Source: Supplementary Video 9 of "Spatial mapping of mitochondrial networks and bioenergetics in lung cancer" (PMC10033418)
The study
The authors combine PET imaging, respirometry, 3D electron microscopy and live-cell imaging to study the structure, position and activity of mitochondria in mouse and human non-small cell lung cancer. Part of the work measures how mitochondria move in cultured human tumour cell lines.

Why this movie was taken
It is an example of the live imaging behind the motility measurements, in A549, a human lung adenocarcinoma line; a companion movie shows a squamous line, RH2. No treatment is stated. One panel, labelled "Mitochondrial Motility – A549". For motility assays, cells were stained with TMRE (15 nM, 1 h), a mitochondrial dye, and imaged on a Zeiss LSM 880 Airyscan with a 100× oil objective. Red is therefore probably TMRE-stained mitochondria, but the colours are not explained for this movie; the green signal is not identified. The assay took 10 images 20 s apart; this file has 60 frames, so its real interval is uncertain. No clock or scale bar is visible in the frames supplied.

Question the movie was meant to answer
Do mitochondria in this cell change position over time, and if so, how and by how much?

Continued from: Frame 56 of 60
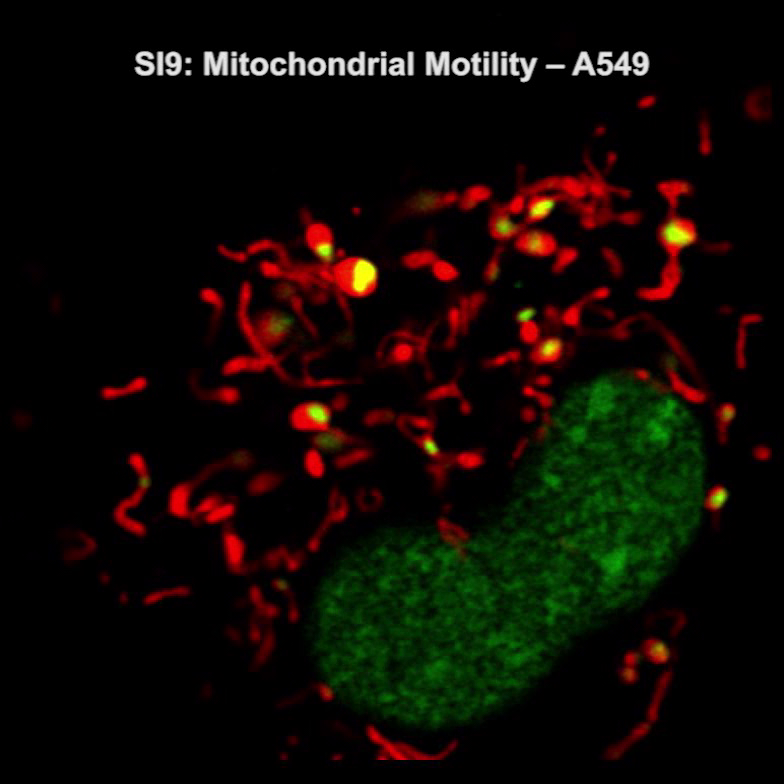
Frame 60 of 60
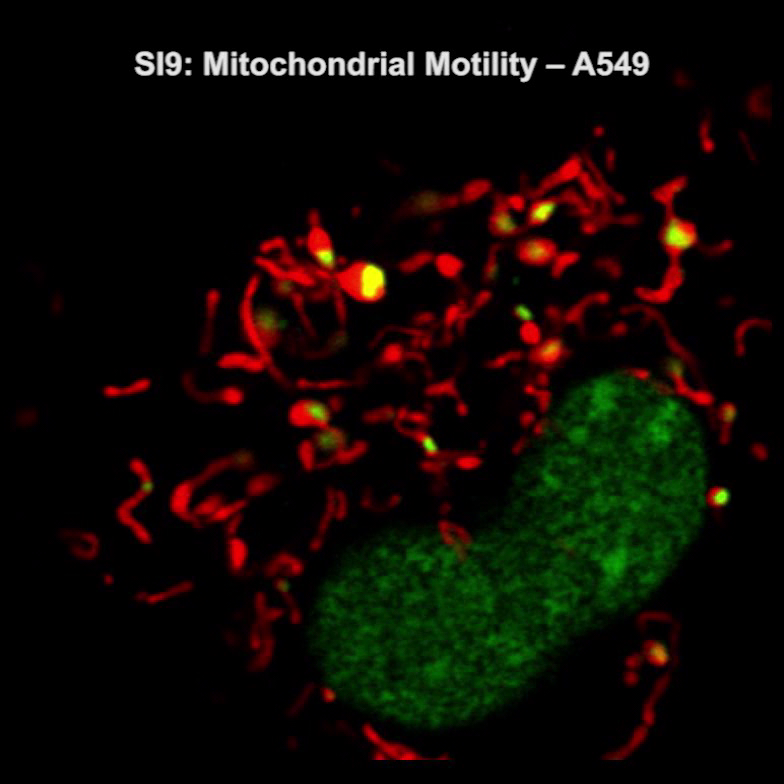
The fastest displacement of the movie is now under way at the cell's upper edge. The outward-moving fragment advances one more frame, then stays as a dim, blurred body. From the same place a faint thin rod separates and travels along the cell margin, covering about two large-bulb widths in three frames. It may be part of that fragment or a second mitochondrion coming into focus; motor transport along a microtubule would explain the speed. Behind it, fine processes gather into a thicker, angular tubule.

The teardrop bulb is stretched again: it edges away from the tubule bundle while a tip stays joined to it and draws out. A bulb deforming toward a retained attachment is better evidence for a tether than simple overlap, though it doesn't prove a shared matrix. Beside the perinuclear bulb, the tumbling spot turns upright, then leans the other way, while staying against its TMRE-stained partner. The perinuclear bulb's own spot fades late while the nucleus does not, so it has probably turned or sunk from focus. In the centre, the looped mitochondrion's curled arms open again.

Across the movie, A549 mitochondria do change position, mostly by thin tubules reaching, bending and swapping contacts, with a few fragments carried along the margin. The teardrop bulb, the best-followed large one, strays less than one bulb width and reverses. Local pulling against tethers probably explains this; absolute speeds cannot be read without a scale or a certain interval.

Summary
Mitochondria in this A549 cell, probably those holding enough membrane potential to retain TMRE, behave as two mechanical classes. Thin tubules reach, bend and exchange contacts, while swollen, spot-bearing bulbs stay nearly in place. Motors pulling narrow membrane along microtubules, as KIF5B does in other mammalian cells (PMC7478960), opposed by tethers, would explain both, but neither is labelled.

By frame 5 a fine bridge has detached and a strand has reached toward the periphery. A link formed by frame 10 is lost by 14, and a process growing from the tubule bundle at 18 loses its connection by 23. A frame of connected-looking tubules at 28 partly comes apart by 33, while a new bulb gains a spot. Central branches switch partners at 39–45, the long peripheral strand retracts by 51, and small pieces travel along the upper margin at 53–60. The teardrop bulb retreats from the bundle by 39, returns by 56, then stretches away while still attached by 60. The nucleus stays steady, so this is not whole-cell drift. Overall TMRE brightness declines slowly by about a fifth, from bleaching, dye loss or focus, but the bulbs in focus stay stained, so nothing suggests general depolarisation.

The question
The movie answers partly. Mitochondria do change position, mainly through local reaching, swinging and contact exchange, with little net migration of the population. The clearest directed movements are at frames 1–5, 18 and 53–60. In the last of these a fragment advances about half a large-bulb width per frame and a faint rod then covers about two bulb widths in three frames. Frames 28 to 33 and 45 to 51 show how short-lived new arrangements are. The teardrop bulb's whole excursion is less than its own width and reverses (39, 56 and 60); most other large bulbs only jostle.

Absolute distance and speed cannot be read without a scale or certain interval. A single optical plane also confuses movement with focus change: one strand's base vanished and returned twice (10 to 14, and 39 to 40), and one bulb detached from its tubule and faded from view at 10–18. Contacts cannot be called fusion, nor gaps fission.

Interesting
Spots of the unidentified label sit in most large bulbs. A549 cells in ordinary culture are known to make such bulbs with clustered nucleoids, stable for hours and with about 20% less potentiometric dye signal than nearby tubules (PMC7993880), so clustered nucleoids are the likeliest reading, with moderate confidence; the dye's identity is still unknown. In the companion RH2 movie a similar signal also fills nuclei and lies along mitochondria. TFAM or anti-DNA staining with a lysosomal marker would identify the spots; omitting the dye and counting bulbs would test for an artefact.

The junction spot streaks along its tubule (23–28), rounds up (39) and stretches again (56). It is probably inside and deformed by tension; moderate confidence, since rotation could look similar. Fast 3D imaging with an outer-membrane marker, before and after laser cutting the tubule, would test this.

A spot beside the perinuclear bulb near the upper nuclear lobe tumbles against a TMRE-stained partner yet shows little TMRE itself. It could be a depolarised, DNA-containing mitochondrion or a tethered lysosome; confidence is low. A potential-independent mitochondrial marker plus LAMP1 would separate these.

